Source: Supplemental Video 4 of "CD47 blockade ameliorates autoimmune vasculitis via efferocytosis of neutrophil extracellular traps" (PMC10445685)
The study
The authors ask whether CD47, a "don't eat me" surface signal, affects the clearance by macrophages (efferocytosis) of neutrophils that have formed extracellular traps (NETs), using human cells, patient kidney tissue and a mouse model.

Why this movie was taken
It is one of a series of time-lapse coculture assays comparing nonstimulated neutrophils, apoptotic neutrophils, and ANCA-induced NETs without antibody, with control antibody or with anti-CD47 antibody. The caption gives only the number; from the order of the series this is probably ANCA-induced NETs without antibody, but the condition is not labelled. For that condition, healthy-donor neutrophils were primed with TNF-α and exposed to patient ANCA-IgG. Green: neutrophils (CMFDA). Red: M1-activated, monocyte-derived macrophages (PKH26). Neither dye specifically marks NET DNA. About five neutrophils were added per macrophage. Single panel; images every 7 min from the start of coculture; printed clock 0:00:00 to 1:03:00 (read as h:min:s). No scale bar in the frames.

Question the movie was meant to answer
Do the macrophages take up the neutrophils during the first hour of coculture, and if so, when and how many?

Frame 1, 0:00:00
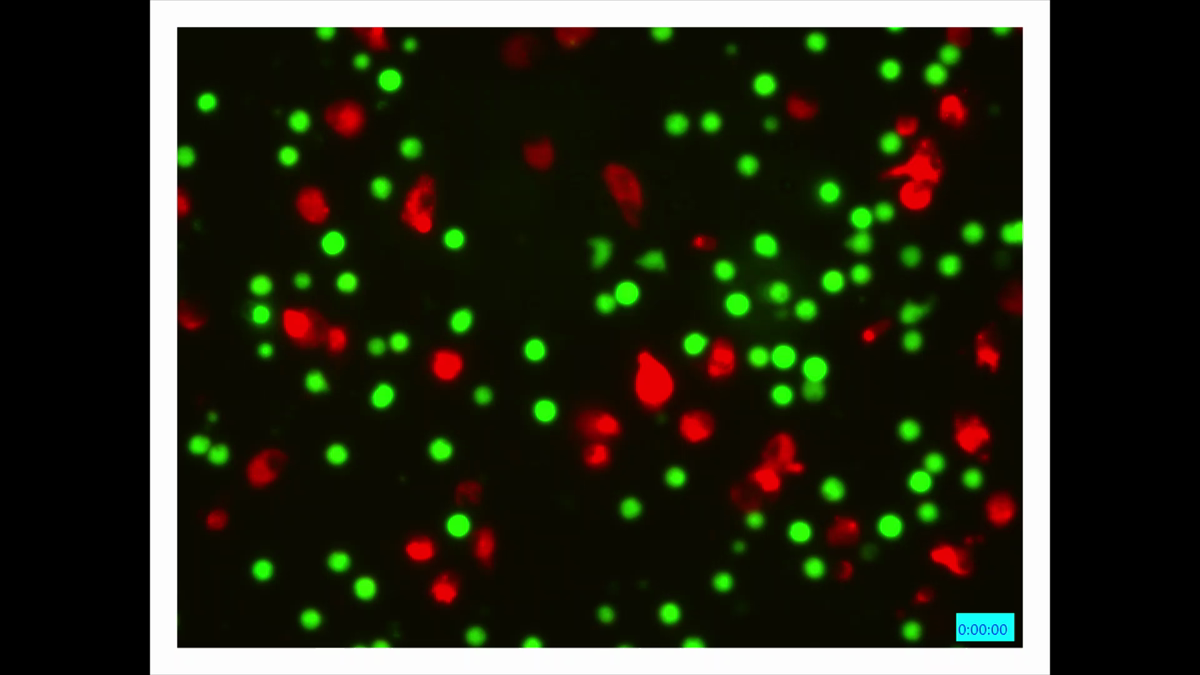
Macrophages and neutrophils have just been brought together, and engulfment has not visibly begun. Macrophages normally clear dying neutrophils by efferocytosis: receptors recognise "eat me" signals such as exposed phosphatidylserine, and actin drives a phagocytic cup around the target. CD47 on the target opposes this through macrophage SIRPα, whose SHP phosphatases restrain the cup's cytoskeleton. If ANCA-activated neutrophils keep CD47 while releasing NETs, they could escape clearance; this movie probably tests that state without CD47 blockade.

Most neutrophils are round, smooth and separate, and they retain CMFDA, a cytoplasmic dye held inside cells, so their membranes are probably still largely intact. A few near the elongated macrophage at mid-field are angular and dimmer, perhaps spreading or losing integrity; NET DNA is unlabelled, so NETosis cannot be judged. The PKH26-labelled macrophages are rounded, elongated or irregular, consistent with adherent cells of varied spreading. Dark areas inside some could be nuclei or vacuoles, where this membrane dye is sparse, and are not evidence of a meal.

Several neutrophils lie beside macrophages, but none is clearly enclosed. Neutrophils outnumber macrophages roughly two to one here, below the added five to one, perhaps because some have not settled. Uptake will require a neutrophil held within a macrophage's outline over successive frames.

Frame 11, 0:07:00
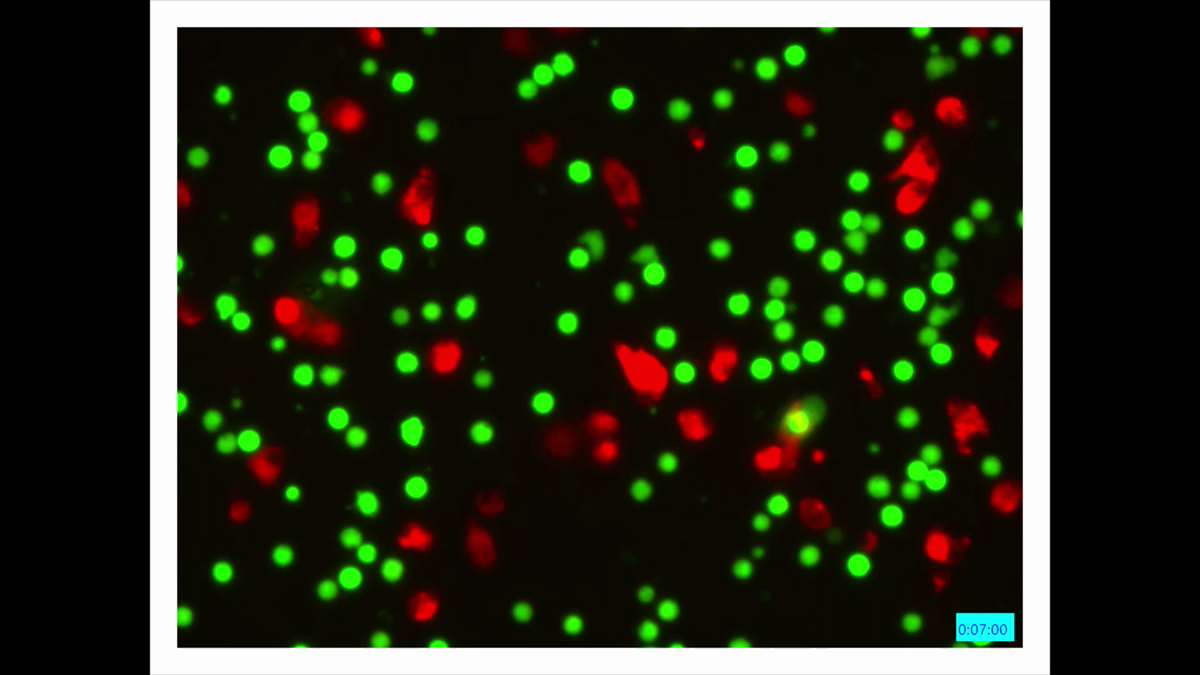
One macrophage has made the first close contact that could become a meal. The upper cell of the cluster right of centre has extended toward neighbouring neutrophils, and its PKH26 signal now overlaps a bright, round CMFDA-filled neutrophil. Actin-driven protrusion probably brought the membrane over or around its target, but a neutrophil lying on top would look the same in this projected view, so this is a candidate for uptake. The dimmer, diffuse CMFDA lobe beyond it is probably a second neutrophil, perhaps swollen or leaking, though dye escaping from the first is possible.

The large central macrophage has changed from a teardrop to a broader, angular shape, so it is remodelling its cytoskeleton, yet the neutrophil beside it remains separate. More neutrophils are now in view, supporting continued settling. The angular, dim ones stay near their places while many round ones shift, suggesting that they are adherent. Nearly all remain outside macrophages.

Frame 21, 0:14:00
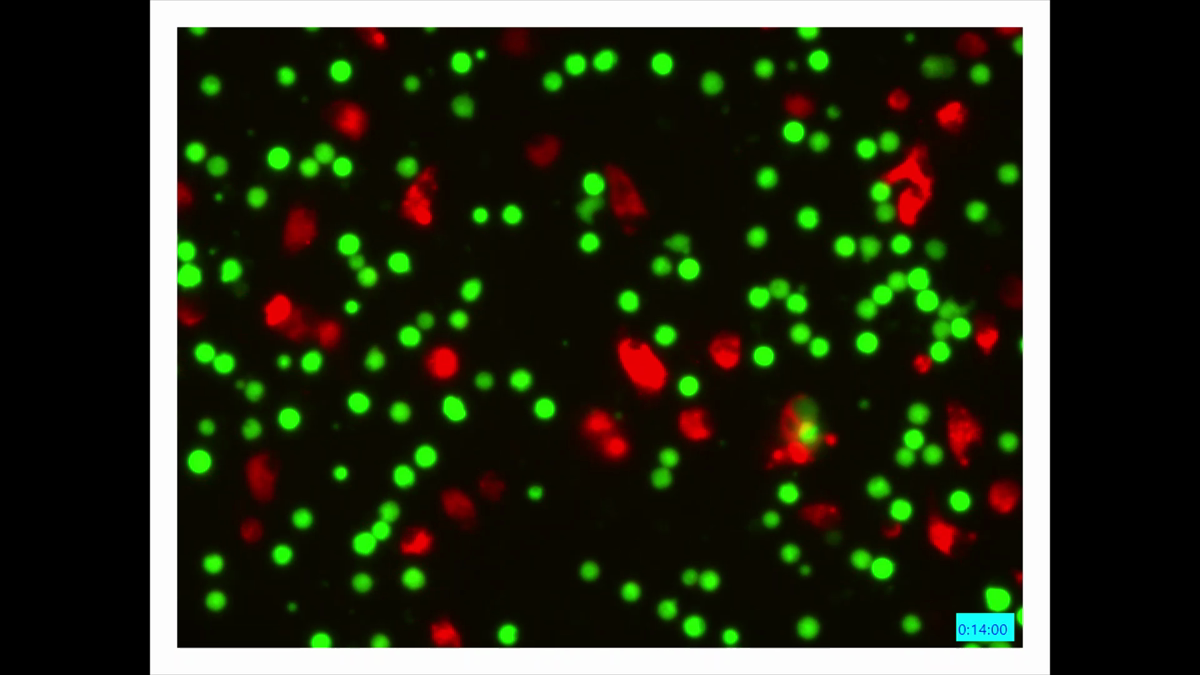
The candidate macrophage still overlaps its target and may be building a cup around it. Its PKH26-labelled membrane now arches along one side of the dim CMFDA lobe and over its far end, while the bright neutrophil sits closer to the macrophage's main body. Most neutrophils elsewhere have moved, but roughly one in five still has a neighbour or itself within a third of a cell diameter of its old place, so staying for seven minutes suggests tethering without showing it. Actin-driven advance of the membrane is the likely cause, though closure cannot be confirmed in projection. The bright neutrophil also looks smaller, and the lobe has dimmed by over a third, perhaps from dye loss or a focus change; seven minutes is early for much digestion.

The branched macrophage at upper right has thinned and opened a dark hollow, with no CMFDA inside. A neutrophil now touches its flank, perhaps only in passing. The large central macrophage has become oval without capturing its neighbours. One crescent-shaped neutrophil has probably crawled over a cell length to the flank of the elongated mid-field macrophage, keeping its polarised shape, so some neutrophils are motile rather than dying. Uptake remains confined to one possible site.

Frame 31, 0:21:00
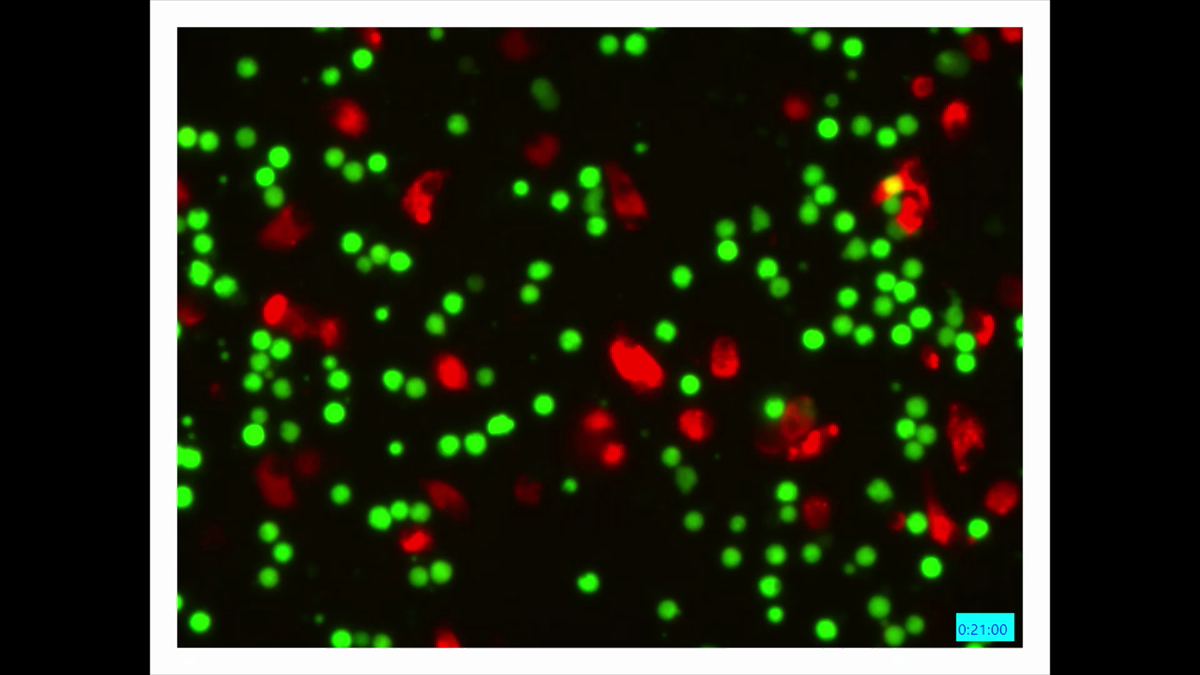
A second macrophage may have begun engulfing a neutrophil, while the first candidate now looks less certain. The branched macrophage at upper right has spread PKH26-labelled membrane over and beyond the neutrophil at its flank, where the CMFDA and PKH26 signals now overlap, and dimmer neutrophils lie just below. Continued contact followed by membrane advance fits an actin-driven cup, but the target keeps a sharp, round outline and could equally be lying on top.

In the first candidate, the bright neutrophil no longer overlaps the macrophage. A similar one sits just outside its edge, so it may have been released or never enclosed; rapid dye loss inside is less likely. The dim lobe persists as a fainter CMFDA patch within a PKH26-rimmed area, perhaps an internalised, leaky neutrophil.

Two neutrophils beside the large central macrophage have barely moved yet remain outside, showing that lasting proximity alone does not ensure uptake.

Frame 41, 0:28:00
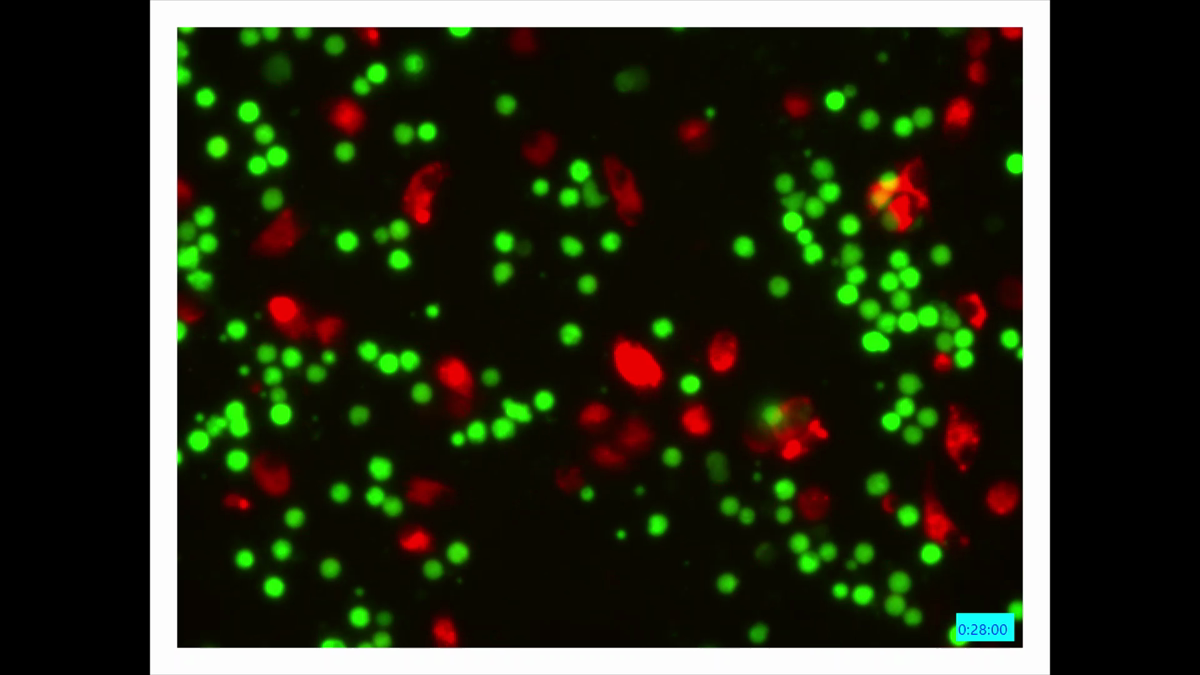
The branched macrophage at upper right is still engaged with neutrophils, perhaps drawing in more. CMFDA signal lies within its PKH26-labelled outline for a second frame, a second neutrophil now overlaps it beside the first, and a dimmer third touches the edge of its lower lobe. The blended signals fit membrane advancing over the targets, although neutrophils stacked above the cell would look alike.

In the first candidate cluster, the neutrophil just outside has stayed at the macrophage's edge, so it may be adhering there. Its sharp disc has become a broad, hazy patch, but the spread signal adds up to nearly the same amount, so it has more likely risen out of focus than leaked its CMFDA. The older dim patch has faded again and is only just visible, which could reflect dye loss inside the macrophage or departure from the focal plane.

Neutrophils have crowded beside and below the branched macrophage, perhaps by migration or drift, but most remain separate. The two beside the large central macrophage are still outside, so possible uptake is limited to two sites.

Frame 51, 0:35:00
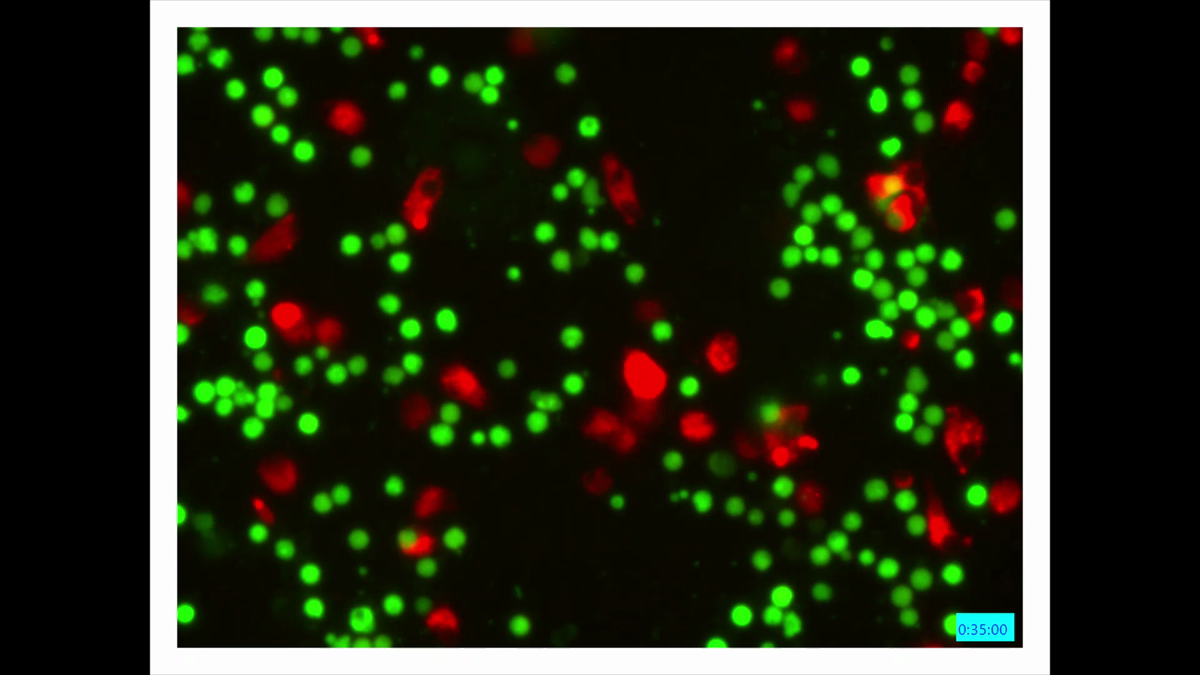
A dim neutrophil has moved from the edge of the branched macrophage's lower lobe to inside its outline, which makes it a stronger candidate for uptake than the bright one above. It sits in a PKH26-poor hollow bordered by a curved band of membrane, as expected of a phagocytic cup or young phagosome; a hollow elsewhere in the same cell holds no CMFDA, so such gaps are not neutrophils by default. The bright neutrophil on the upper body stays crisp and round, and the overlap has not grown, so that cell is holding rather than tightening. The lower lobe may be a separate macrophage pressed against the upper one. Closure remains unproven.

A third candidate has appeared at lower left, where a small macrophage that was free of CMFDA now overlaps a neutrophil at its flank. One frame cannot separate early engulfment from a chance overlap.

The first candidate has made no clear progress: its diffuse neutrophil remains at the edge while the macrophage's nearby membrane has changed shape. The large central macrophage still has neighbours but no meal. Uptake remains sparse after 35 minutes, probably limited by recognition or cup formation rather than by target supply.

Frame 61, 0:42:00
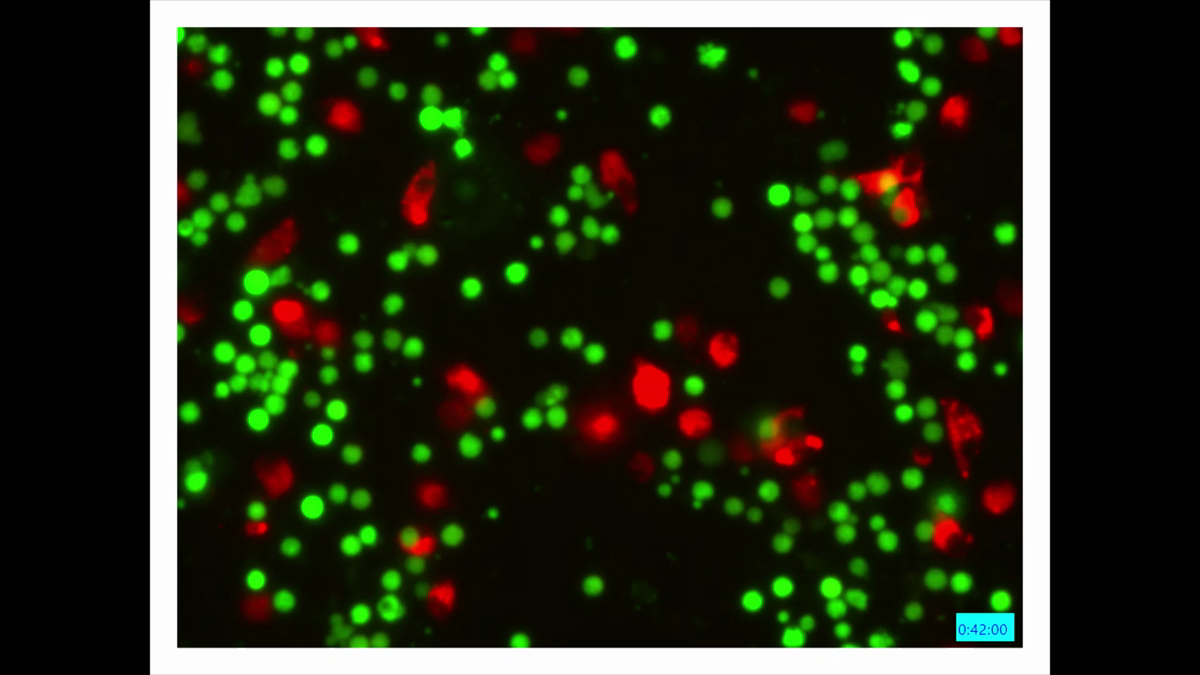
The branched macrophage pair at upper right still holds its candidates. The upper body has pushed out a new process on one side while the bright, round neutrophil stays on it, and the dim neutrophil in the lower lobe now looks more fully ringed by membrane. The latter fits a closing cup or phagosome, with the rest of the cells free to keep remodelling.

The small macrophage at lower left keeps its neutrophil at its flank for a second frame. A free neutrophil on its other side has also stayed almost still, so persistence does not yet separate capture from two cells resting together.

In the first candidate, the macrophage has opened into a curve, but its hollow faces away from the diffuse neutrophil, which stays on the outer side. The curve surrounds only the last faint trace of the older patch, so it is not a cup forming on the visible neutrophil.

A fourth candidate has appeared at lower right: a spindle-shaped macrophage has shortened and rounded, and a hazy neutrophil now abuts it, as yet only a contact. A macrophage left of centre has also met a neutrophil at its tapering end. The large central macrophage still has no meal, so uptake remains confined to a few cells.

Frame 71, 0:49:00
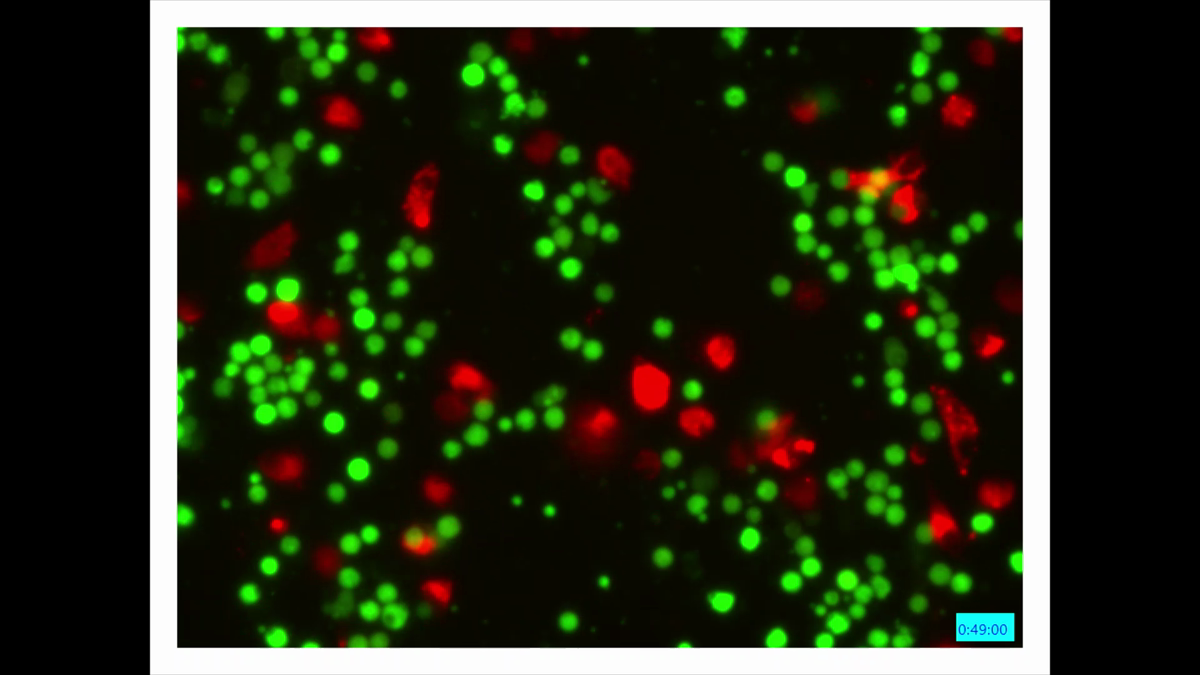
The small macrophage at lower left is now the clearest new case of possible uptake. Its neutrophil, which lay at the flank, sits wholly within the PKH26-labelled outline, and the two signals blend more fully, as expected if actin-driven membrane is advancing around a held target. At upper right, the upper macrophage body now overlaps a second neutrophil, while the dim, ringed one in the lower lobe persists.

The lower-right candidate has failed: its hazy neutrophil is gone and the macrophage has become angular with no CMFDA inside, which fits a detached contact better than a meal, since digestion within seven minutes is unlikely. In the first candidate, the macrophage has folded away its open curve with nothing inside, and the neutrophil remains mostly at its edge.

Several neutrophils at upper left, away from macrophages, have become broad and dim, about 1.4 times as wide as crisp neighbours. Their edges are nearly as sharp, so focus alone is a poor explanation; they are probably flattening or swelling and losing CMFDA. In other work, neutrophils flatten before releasing NETs (PMC10418979), but DNA is unlabelled here.

A bright neutrophil newly touches a macrophage at left, only a contact so far. Contacts form more often than they progress.

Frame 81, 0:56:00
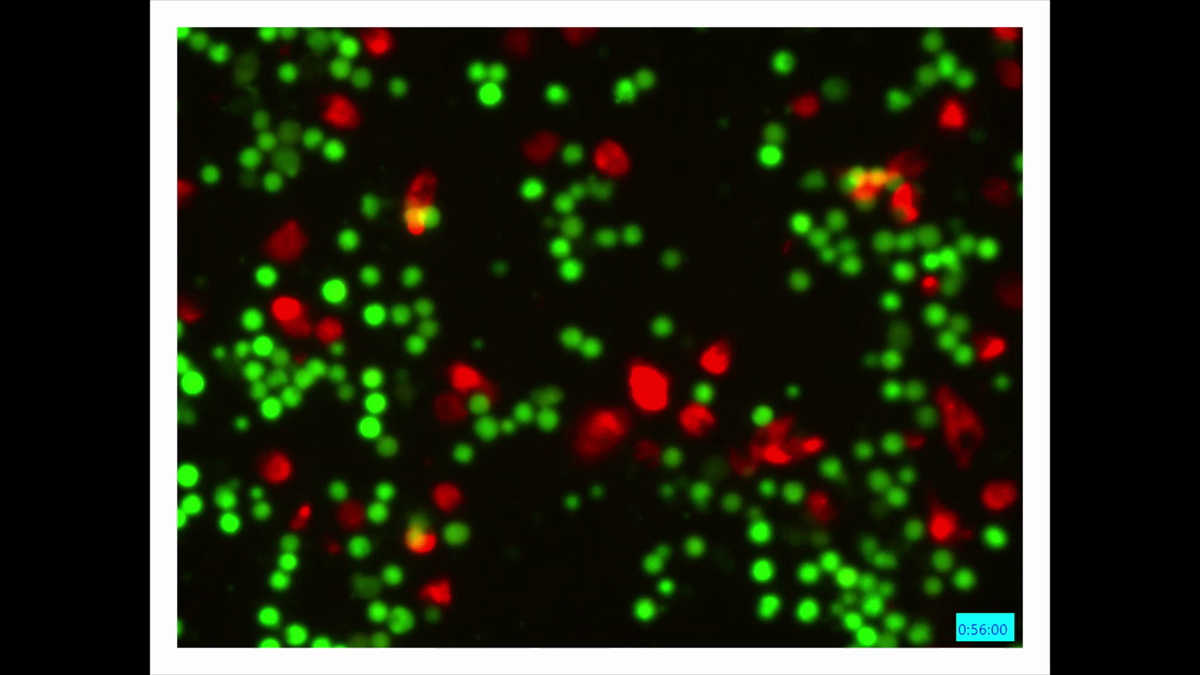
A new macrophage has met neutrophils and may be starting a capture. The elongated cell at upper left, free of CMFDA seven minutes ago, keeps its length, but a neutrophil now overlaps its lower end with another pressed alongside. An actin-driven cup could form this fast, but one frame cannot exclude a neutrophil resting on top.

At upper right, the two bodies of the branched macrophage have come apart, so they are probably two cells. The upper one overlaps a row of about three neutrophils, suggesting that an engaged cell keeps meeting targets. The lower one still carries the ringed neutrophil as a fainter patch inside its outline, which fits dye loss within a phagosome, though focus is softening across the field.

The small macrophage at lower left keeps its neutrophil, but CMFDA signal protrudes beyond its edge, either because uptake is incomplete or because a second neutrophil overlaps it. In the first candidate, a crisp, bright neutrophil sits outside the macrophage; if it is the same cell, its haze was defocus rather than leakage.

The broad neutrophils at upper left have widened and dimmed further, so more of them may be losing integrity without being eaten. The bright neutrophil at left has left its macrophage. Most contacts still do not progress.

